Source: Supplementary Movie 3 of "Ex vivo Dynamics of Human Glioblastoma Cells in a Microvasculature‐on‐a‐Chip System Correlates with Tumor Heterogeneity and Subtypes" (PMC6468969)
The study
The authors mix human endothelial cells with human brain tumor stem-like cells in fibrin gel inside a microfluidic chip, let the endothelial cells form microvessels, and use live imaging to study how the tumor cells behave in this environment.

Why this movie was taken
It is part of the live tracking of single tumor cells in the chip. Green: GFP-expressing human umbilical vein endothelial cells (HUVECs), which form the microvessels. Red: GS5 cells, a patient-derived glioblastoma neurosphere culture, stained with the membrane dye DiI before loading. No drug or genetic treatment is described. Single panel, fluorescence microscopy with a 4X objective at 37 °C and 5% CO2. The printed clock gives hours after cell loading, from 48 to 68.5 h; the methods state one image every 30 min for 20 h, although the file has 48 frames. The length of the white scale bar is not stated for this movie.

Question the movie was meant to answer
How do individual tumor cells behave over time, in position and shape, relative to the microvessels?

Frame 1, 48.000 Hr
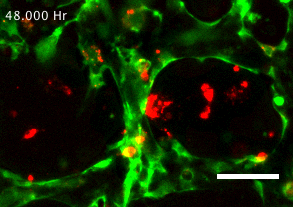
Two human cell populations share a fibrin gel here. GFP-expressing HUVECs assemble into microvessels: in gels like this, endothelial cells elongate, join into cords, and hollow them into tubes while degrading and pulling on the fibrin. DiI-stained GS5 glioblastoma cells were mixed in from the start, so they did not have to arrive through the circulation. In brain, glioblastoma stem-like cells often occupy perivascular niches and migrate along vessels, guided by endothelial signals and matrix. The movie asks whether single GS5 cells stay, move or change shape according to their position relative to the vessels.

At 48 h, the endothelial cells have already built a branched network. A broad central trunk with brighter margins and a dimmer interior is probably a tube, while thin strands border large GFP-free areas that are most likely gel. GS5 cells occupy both settings. Some lie on or against the trunk, including two compact ones overlapping its lower part and a large, irregular DiI-rich cell or cluster with projections abutting its side. Others sit apart in the gel, some rounded and one elongated. Overlap in this projection cannot separate cells inside the wall from cells above or below it, and small DiI specks may be debris or dye taken up by endothelium.

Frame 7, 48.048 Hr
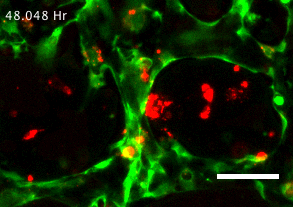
The network and tumor cells hold their places while cells remodel their edges. Along the thin endothelial strand arching over the largest gel area, a short spur shrinks and the margin smooths. At the upper end of the trunk, HUVECs reshape fine processes, one now projecting outward. Such turnover is probably actin-driven probing and retraction, with the strand kept taut by contractility and adhesion.

The GS5 cells change shape more than position. The elongated cell isolated in gel extends a thin process from one end, perhaps a leading protrusion, though its body has not followed. On the upper trunk, the DiI-rich part of one cell or adjoining pair narrows at its middle; squeezing, tilting or separation could explain this, and division is not established. The large mass beside the trunk and the paired bodies in gel barely move. The clock steps by only half a minute here, and the small, steady drift of the GFP pattern from frame to frame fits such a fast series, so these are edge movements over about three minutes rather than over hours.

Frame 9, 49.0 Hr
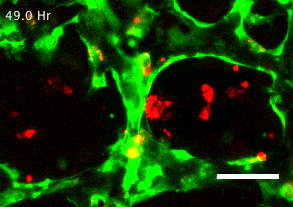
The endothelial network reorganises its junctions while keeping its layout, with nearly all the visible change after the frame marked 48.5 h; that frame differs from the one at 48.048 h no more than the half-minute frames do, so it was probably taken soon after it. HUVECs at the top of the trunk withdraw their ragged processes into a smoother, more continuous sheet, probably through contraction and tighter cell-cell adhesion. On the far side of the large gel area, a bright, rounded HUVEC is lost from the thin strand and irregular processes lie near its place; respreading, division or detachment could explain this. GFP rises abruptly almost everywhere, so exposure, display or focus is likelier than increased expression.

The isolated elongated GS5 cell retracts its thin process and extends its opposite end with little net movement, so the earlier process was not a stable leading edge; this looks like probing without fixed polarity. On the upper trunk, the narrowed DiI-rich body becomes one compact oval bordered by GFP, weakening the division reading. The large GS5 mass and the pair in gel remain nearly stationary.

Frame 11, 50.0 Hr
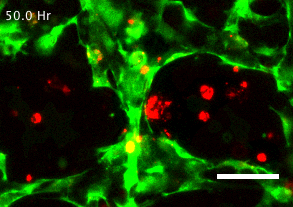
The GS5 cells now diverge in behaviour. The isolated elongated cell crosses the gel by more than its rounded diameter, mostly in the first half hour, then slows and becomes compact. My reading of it as only probing was therefore too static. It probably loosened its fibrin attachments and contracted, though passive displacement in the gel remains possible. The pair in gel rounds up after 49.5 h, widening the gap between the two cells while their centres barely move. Retraction of protrusions fits; premitotic rounding is possible, but no division is visible. The large mass stays beside the trunk.

HUVECs rebuild the borders around these cells. One pulls clear of a GS5 cell at the lower edge of the large gel area and joins a strand continuous with the trunk's base, leaving the tumor cell behind, so that contact was transient. A fine process beside the large mass reaches the lower endothelium at 49.5 h, then ends freely, suggesting a failed bridge.

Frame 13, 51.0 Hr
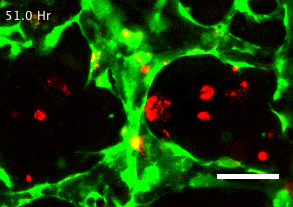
The endothelial cells consolidate some connections while breaking others. Beside the large GS5 mass, the fine HUVEC process reconnects with the lower endothelium and joins the gel border by 51.0 h, so calling it a failed bridge was premature. On the arching strand, a thickened HUVEC region shifts away from the trunk, probably by a cell migrating or redistributing its contents along the strand. The strand's far end detaches from the neighbouring endothelium and tapers freely. On the trunk's opposite flank, a DiI-containing HUVEC narrows and parts from its neighbour, consistent with contraction outpulling weak junctions.

Of the two GS5 bodies on the lower trunk, the more strongly GFP-overlapped one has slid most of its own width toward the neck since 49.5 h and now lies against the other, either crawling on the vessel or carried by it. The weaker-overlapped one becomes irregular and elongated along the vessel after 50.5 h, perhaps spreading on endothelium or its matrix. In gel, the isolated cell creeps slightly toward the trunk while staying compact, and the smaller member of the pair flattens without dividing, weakening the premitotic reading for that cell. The large mass stays put.

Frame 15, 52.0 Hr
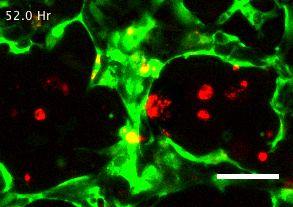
The HUVECs are repairing breaks and redistributing along existing tracks. The arching strand's loose far end rejoins its neighbour, and two separate HUVECs on the far gel border lengthen and meet by 52.0 h, making that border nearly continuous. On the trunk's flank, the DiI-containing HUVEC also regains contact with its neighbour, so that parting was temporary. Beside the large GS5 mass, however, the process that had joined the lower endothelium breaks away again and ends freely, suggesting an immature, strained junction.

After 51.5 h, the thick endothelium where the arch meets the trunk gathers into a rounded HUVEC beside the compact GS5 cell, leaving the arch thinner; contraction or migration could do this. That tumor cell barely moves but now overlaps GFP strongly, probably because a HUVEC slid across it, though uptake or a focus change is possible.

On the lower trunk, the elongated GS5 body shortens by 51.5 h, so its spreading did not last. The large mass and the gel-resident cells stay nearly in place.

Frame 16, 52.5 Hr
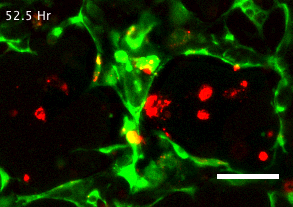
The HUVECs shift into a thinner, more contracted arrangement around largely stationary tumor cells. Upper-trunk endothelium separates into compact, rounded cells, while below them bright margins frame a dim interior converging to a narrow neck. That fits a tube or thin sheet under tension, but GFP falls across the field, so a focus or exposure change may exaggerate the thinning. The arch's link to the trunk fades to a faint trace, suggesting that the HUVEC gathering there drew material from the strand or weakened its junction. Beside the trunk's base, a spindle-shaped HUVEC becomes distinct, and the unattached process near the large GS5 mass is no longer visible, probably retracted.

The upper-trunk GS5 cell now shows a GFP-free edge below the rounded HUVEC. This favours shifting overlap over complete uptake. The isolated GS5 cell grows a short point without its body advancing, while the large mass and gel pair stay put, so endothelial rearrangement does not readily drag them along.

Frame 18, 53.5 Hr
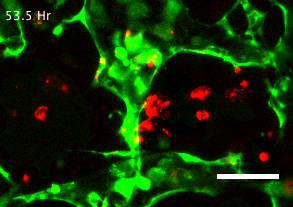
A GS5 cell is leaving the lower trunk, the clearest tumor-cell departure from endothelium so far. The compact cell that had overlapped GFP stretches outward by 53.0 h, and by 53.5 h most of its body lies in the gel, with a tapered rear still touching the vessel and its far side reaching the large GS5 mass. It sheds the GFP overlap as it emerges, so the overlap probably came from HUVECs above, below or around it rather than from engulfment. Active crawling with a lagging rear attachment fits, but HUVECs also crowd into the trunk's neck and may have squeezed it out. Its smaller neighbour stays at the wall.

The arch regains its link to the trunk, so the earlier fading was temporary thinning or partly imaging. On the lower gel border, a HUVEC withdraws its free tip and reaches a faint process toward the trunk's base.

In gel, the larger cell of the pair elongates toward the trunk after 53.0 h; the isolated cell hardly moves.

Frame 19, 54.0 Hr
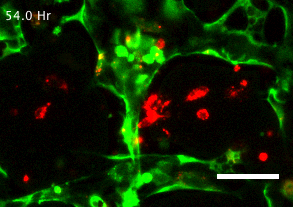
The departing GS5 cell moves its body off the endothelium and against the large GS5 mass. A tapering DiI-labelled rear still reaches the trunk wall, while a new point projects into the gel from where cell and mass meet. Forward traction with a rear adhesion slow to release fits, and makes passive squeezing by HUVECs a weaker explanation. The cell's outline now merges with the mass, so it may be adhering to other tumor cells; fusion cannot be inferred. Its smaller neighbour stays at the wall.

In gel, the larger cell of the pair becomes a spindle tapering toward the trunk, extending its earlier elongation, while its partner stays round. The isolated cell puts out a short process tipped by a DiI-rich knob.

Among the rounded upper-trunk HUVECs, the exposed GS5 edge disappears and a DiI-rich body appears on their opposite side, either the same cell slipping past or another entering focus. The trunk's neck thins to two margins around a dim core, consistent with a narrow lumen.

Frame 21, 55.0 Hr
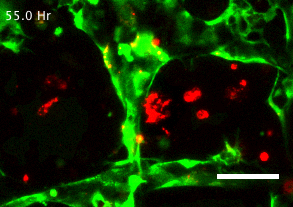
The departing GS5 cell completes its release from the trunk within the first half hour: its tapered rear detaches and is drawn into the large GS5 mass, leaving a gap beside the vessel. Loss of the last rear adhesion followed by contraction fits. Its point into the gel also shortens, so the cell appears to settle among tumor cells rather than continue outward. The smaller neighbour stays at the wall, now with more GFP overlap.

In gel, the isolated cell's knobbed process lengthens and, by 55.0 h, its body has thinned along the same axis, as if contents were flowing forward. The larger cell of the pair shortens to a compact, two-lobed shape slightly nearer the trunk; division is not established.

HUVECs pull the trunk's flank into a straight margin containing the DiI-bearing cell, while rounded cells above merge into a bright aggregate. The arch's thick portion retreats from the trunk, leaving a faint link, while its far end reaches the gel border. Tension and redistribution along strands probably drive both.

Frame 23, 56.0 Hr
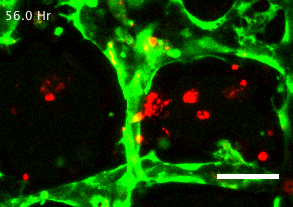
The GS5 cell that left the trunk goes back to it. By 55.5 h the lower part of the large tumor mass spreads in two directions, with one point touching the vessel wall. By 56.0 h a DiI-rich body overlaps the trunk's GFP, and the mass has lost that part of its outline. I was wrong that the cell had settled among tumor cells: it, or possibly a neighbour from the mass, gripped the endothelium and pulled its body across. The overlap cannot show whether it lies on, in or behind the wall. Its smaller neighbour stays at the wall.

In gel, the isolated GS5 cell shortens and rounds up against a faint DiI-speckled body, apparently by drawing in its rear. The larger cell of the pair rounds without dividing.

HUVECs reinforce the network. The arch's frayed link becomes a continuous border backed by a GFP sheet, and the trunk's base broadens into a webbed junction, probably through spreading and new cell contacts, though focus may contribute.

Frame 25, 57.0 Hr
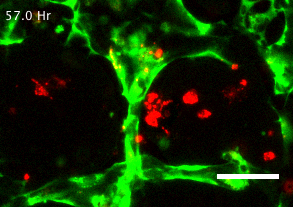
The GS5 cell that returned to the trunk leaves it again, so its renewed grip on the endothelium was brief. By 56.5 h it has lost its GFP overlap but still touches the narrowed neck; by 57.0 h it is a compact body at the lower end of the tumor mass, with a gap to the wall. Adhesion to the mass may be pulling it back, though the thinning wall also exposes it. Its smaller neighbour loses overlap too but keeps contact.

The arch fails under tension: before 56.5 h it parts from its far strand, whose HUVECs gather into a bulky body by 57.0 h, as if recoiling. The remaining arch draws into a tapered cell ending at a small DiI-rich body, possibly an anchor. The sheet behind it is lost, so last interval's reinforcement was short-lived.

In gel, the isolated GS5 cell moves about one rounded diameter past the faint DiI-speckled body by 56.5 h, away from the trunk, then stays there while it spreads and extends a fine process. The pair stays put.

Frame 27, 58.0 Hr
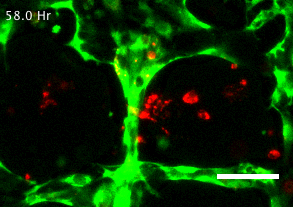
A GS5 cell at the lower end of the tumor mass moves back onto the trunk, so the retreat at 57.0 h was one phase of repeated contact and release. By 57.5 h a DiI-rich lobe bridges the gap to the neck. By 58.0 h DiI overlaps GFP across the neck, while the body outside shrinks to a wedge with a trailing tail. Adhesion to the endothelium or its matrix followed by forward flow of the body fits, though HUVECs may also be sliding over it. Whether it enters the wall is unresolved.

HUVECs thicken the neck and fill much of the dim region above it, leaving a small GFP-poor oval that could be a lumen segment, vacuole or gap. On the lower gel border, the upright HUVEC flattens into the strand after 57.5 h. The bulky far-side HUVECs respread into branched forms, so the recoil was reversible; the arch stays detached.

The isolated GS5 cell stretches into a thin line by 57.5 h, then gathers into DiI-rich patches most of a cell diameter back along the way it came, so its direction has reversed. The gel pair barely moves.

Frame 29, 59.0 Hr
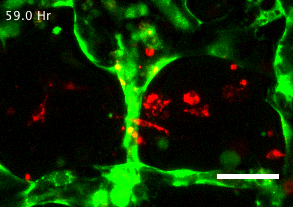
The GS5 cell at the neck now reaches across the endothelial trunk. At 58.5 h its overlap with GFP shifts to the near wall while its body lengthens outside. By 59.0 h it is a spindle clear of the tumor mass, ending at the DiI patch in gel, and a faint DiI process emerges beyond the trunk's opposite wall. A leading process pulling the body along fits, though the projection cannot tell whether it passes over, under or through the vessel. Two round DiI spots newly overlapping the trunk below may be part of this cell or its smaller neighbour spreading.

In gel, the smaller pair member extends toward the trunk, while the isolated cell re-forms a spindle and keeps moving back the way it came. The faint DiI-speckled cell it has left also becomes a spindle, sending a process toward the trunk. Another GS5 cell points toward the far endothelial border.

HUVECs thin the arch until only a faint trace joins its trunk-side taper to a dim, rounded cell. The small oval widens upward into a larger GFP-poor space, making an isolated vacuole less likely.

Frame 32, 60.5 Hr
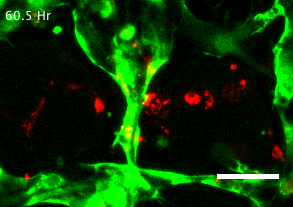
The GS5 cell completes its crossing to the opposite side of the endothelial trunk. In the first half hour its body shifts from one flank to the other, behind the process that had emerged beyond the wall. By 60.0 h it is free in gel, and by 60.5 h it is compact and farther from the vessel. A leading process gripping matrix, followed by contraction of the body and rear, fits. The trunk stays continuous, but this projection cannot distinguish passage over, under or through it. The small DiI patch where its tail had ended was already there at 48 h, so it is not membrane shed during the crossing. The two DiI spots on the lower trunk stay behind.

In gel, the smaller pair member stretches and shifts most of its own length up beside its partner. The otherwise stationary large mass overlaps the wall's GFP by 60.5 h.

HUVECs shorten the arch's remnant into a blunt, thick cell, consistent with recoil after losing its far anchorage. Below the crossing, the trunk separates into GFP-rich strands with dim gaps and sprouts a branched process, suggesting active remodelling.

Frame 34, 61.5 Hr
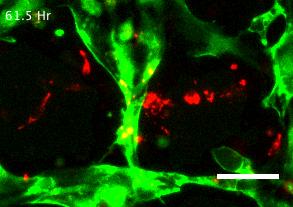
The GS5 cell that crossed the trunk now travels through the gel alongside it, in two steps. By 61.0 h it has stretched into a spindle with a fine leading process, which passes the faint spindle's trunkward process, and a thick tail, its body barely moved. By 61.5 h the body has jumped more than three rounded cell diameters, about two-thirds of the scale bar, up beside the straight endothelial flank, and the tail is gone. Extension, grip and then rear contraction fit, and this pulsed migration makes simple displacement unlikely. A gap separates cell and wall, so guidance by endothelial signals or aligned fibrin is only a guess. The long spindle nearby lengthens at both ends without translocating. The smaller pair member draws level with its partner by 61.0 h. The large mass loses its GFP overlap but still abuts the wall.

HUVECs extend the trunk's new branch into a taut thread that reaches, or nearly reaches, the basal strand, and they web over gaps at the base. The arch's remnant draws back into the trunk, beside a widening GFP-poor space. Near the lower border, a thin GFP ring sharpens, perhaps a vacuolated cell or small lumen, though focus contributes.

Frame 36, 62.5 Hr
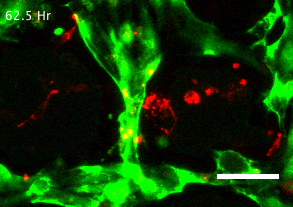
The GS5 cell that crossed the trunk now regains endothelial contact farther along the vessel's straight flank. By 62.0 h it reaches that HUVEC strand as a knobbly spindle; by 62.5 h a DiI-rich front overlaps the strand's GFP near its outer end, while a tapered rear trails into the gel. Leading-end adhesion with the rear still to be drawn in fits, and contact makes guidance by the endothelium or its matrix more plausible, though not proven.

The large GS5 mass stays put but sends out a fine curved process, which reaches or nearly reaches the isolated DiI patch by 62.5 h. It could be a probing protrusion, perhaps a tumor microtube like those described in other glioblastomas. The long spindle in the gel bends its upper end toward the faint spindle beside it, narrowing the gap between the two cells.

HUVECs lose the trunk's new thread: it parts from the base by 62.0 h and shrinks back, so that connection failed. GFP-poor spaces open beside the base and within the lower trunk, consistent with lumen enlargement or cells pulling apart.

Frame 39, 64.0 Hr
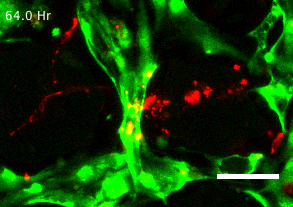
The large GS5 mass redirects its activity from the gel to the trunk. Its curved process is gone by 63.0 h; so brief a contact argues against a lasting network microtube, although invasive tumor microtubes also protrude and retract [PMC12916726]. From 63.5 h DiI increasingly overlaps the neck, almost spanning it by 64.0 h. Tumor cells adhering and extending onto the endothelium fit, though passage into the wall is unresolved. Lower on the trunk, the two round DiI spots draw together into one twin-lobed body by 63.0 h.

The cell that crossed earlier loses its GFP overlap by 63.5 h but stays beside the flank. Its rear did not draw in as I expected: a beaded thread lengthens behind an almost stationary body, reaching a DiI spot near the gel spindles by 64.0 h, probably a new process as well as a stretched tail. The long spindle closes most of its gap to the faint spindle by 63.0 h, so tumor cells also meet one another.

HUVECs smooth the lower trunk and spread a dim sheet across the gap beside the base, making lasting lumen enlargement there less likely. The ring near the lower border becomes a compact, GFP-rich cell by 63.5 h. On the far border, a HUVEC tip meets a GS5 cell.

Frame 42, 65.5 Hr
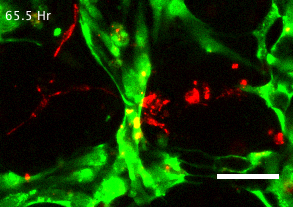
The twin-lobed DiI body on the lower trunk appears to leave the endothelium for the gel. It loses GFP overlap by 64.5 h as a gap opens around it among the HUVECs, shifts up against the DiI at the neck by 65.0 h, and is gone from that place by 65.5 h, when DiI fills the near wall and an elongated body emerges outside, reaching the old DiI patch. A GS5 cell crawling across and out fits, but the body outside could come from the neck's other DiI. A separate DiI bar still lies across the neck; the large mass stays put.

Along the straight flank, the cell that crossed earlier shuttles between its ends. At 64.5 h its front has let go and its body has dropped back more than a rounded diameter; by 65.0 h it overlaps the strand's GFP again, its thread shortened and thickened, and by 65.5 h a slender front extends along the HUVEC strand. The long spindle branches, while the faint spindle beside it extends a process to or near the trunk. The GS5 cell at the far border rounds up.

HUVECs draw a curved margin across the neck and retract the basal sheet into lobes joined to the lower border by thin threads, probably under contractile tension.

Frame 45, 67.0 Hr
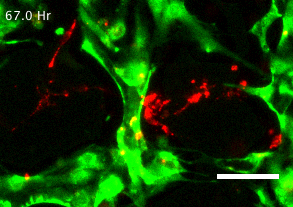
The exit from the trunk now looks more like real GS5 movement. The bright patch of DiI-GFP overlap on the near wall shrinks by 66.0 h and is gone by 66.5 h, as DiI thickens just outside. The body then pulls off the endothelium and joins the large mass's lower edge by 67.0 h, consistent with rear release and adhesion to other tumor cells.

The cell that crossed earlier reverses polarity: its lower end extends a knob-tipped process first, and its upper front withdraws after 66.5 h. The front along the strand was therefore not a lasting direction. In gel, the pair closes its gap by 66.5 h, becoming one elongated DiI outline tapering toward the mass; contact is likelier than fusion. The long spindle gathers into a star-shaped body with short new arms, while its long arms thin but persist.

HUVECs clear the neck. The curved margin withdraws upward and the edge carrying the DiI bar draws downward, leaving bright edges around a dim core, as a reopened lumen or stretched sheet would. The flank HUVEC loses its upper connection and slides toward the neck. On the far border, a HUVEC sprouts past its GS5 neighbour.

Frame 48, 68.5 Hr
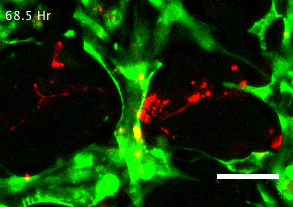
A GS5 cell at the lower edge of the large mass turns toward the trunk again. By 67.5 h a fine DiI process extends across the near wall into the projected dim core. It persists while the gel-side tail shortens, and by 68.5 h the tail has parted from the old DiI patch and DiI overlaps GFP at the wall. Front grip followed by rear retraction fits, much like the start of the earlier crossing, but entry into a lumen is unproven. Below it, the DiI bar left at the neck slides down the near wall and merges in outline with the smaller GS5 neighbour by 68.5 h, crawling or carried by the HUVEC edge.

The cell that crossed earlier draws its upper end down toward a nearly fixed lower end, then spreads a foot toward the trunk, supporting reversed polarity. The gel pair lengthens its process almost to the mass.

At the trunk's base, a HUVEC lobe arches back to the trunk by 68.0 h and GFP fills the enclosed gap by 68.5 h. A DiI spot moves inward with it, perhaps carried by endothelium.

The movie ends with tumor cells still probing and switching contacts with a network that is still remodelling.

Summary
HUVECs form a contractile, adhesive network in fibrin, and GS5 cells probe, grip and release both gel and endothelium within it. The main trunk persists from 48 to 68.5 h, but its connections keep turning over. Contacts break and re-form around 51-52 h, and the arching strand separates between 56 and 57 h, then its remnant shortens into the trunk, as expected under tension. Late on, bright margins frame a dim core that may be a lumen.

The large GS5 mass stays beside the trunk while cells at its edge exchange contacts. One GS5 cell slides up the lower trunk at 49.5-51.5 h and leaves it at 53-55 h; it or a neighbour then repeatedly returns and withdraws. A cell reaches across at 59.0 h, is free on the opposite side by 60.0 h and jumps more than three rounded cell diameters along the flank by 61.5 h. It touches the endothelium at 62.5 h, shuttles, and reverses polarity by 67 h. Extension followed by rear retraction suggests active migration. Away from the vessel, the isolated GS5 cell travels nearly four diameters by 57 h and is most of the way back by 59.5 h, and the gel pair's two members each shift about one cell length.

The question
The movie answers this partly. Individual GS5 cells differ: some stay nearly fixed, others alternate between compact and elongated forms, and one crosses the trunk's projected width. Vessel contact is often reversible. Compact gel cells at 52.0 h contrast with spindle or branched forms at 61.5 and 68.5 h; departure and return show at 53.5-56.0 h, and crossing and later movement at 59.0-61.5 h. Cells travel both when compact and when elongated, and the long spindle stays almost in place after 61 h, so shape and travel are only loosely linked. The movie does not establish vessel attraction, invasion or entry into a lumen: depth is unresolved, identities blur at the mass, few cells can be followed, and there is no vessel-free comparison. The scale bar has no stated length and the 48.5 h label is doubtful, so speeds are best given in cell diameters per half hour.

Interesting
1. GS5 cells repeatedly contact and leave the trunk's neck (53.5-68.5 h), and one crosses. The neck could offer favourable adhesion or a weak barrier; withdrawal could also be partial contact repulsion, since endothelial ephrin-B2 repels and confines non-tumorigenic neural cells while stem-like glioma cells escape it [PMC4924994]. I am confident of repeated contact, but unsure whether one cell is responsible or crosses the wall. Confocal stacks with sparse nuclear labels, a perfused lumen dye, and ephrin or integrin blockade would test this.

2. Several gel-resident GS5 cells become elongated or branched late on, although the far-border cell, rounded at 65 h, is longer again by 67 h. Beside the trunk, what looks like one long branched cell at 64-68.5 h is two spindles nearly touching end to end, and the gel pair reaches toward the mass, so tumor cells may be linking up. Fibrin softening, HUVEC-derived cues or tumor-tumor contact might promote this. The shape changes are clear; their cause is a guess. Tumor-only gels, HUVEC-conditioned medium and protease or myosin inhibition would separate these explanations.

3. DiI spots overlap HUVECs, including a flank cell that carries them from 48 h on and keeps them as it elongates. Endothelial uptake of tumor membrane is possible, and DiI is known to transfer to unlabelled cells and to persist in dead ones [PMC10353338], but simple overlap could also explain the spots. The small DiI patch beside the trunk is present throughout, so it is not a trail left by the crossing cell. A genetically encoded GS5 membrane reporter, dye-only controls and three-dimensional imaging would test transfer.

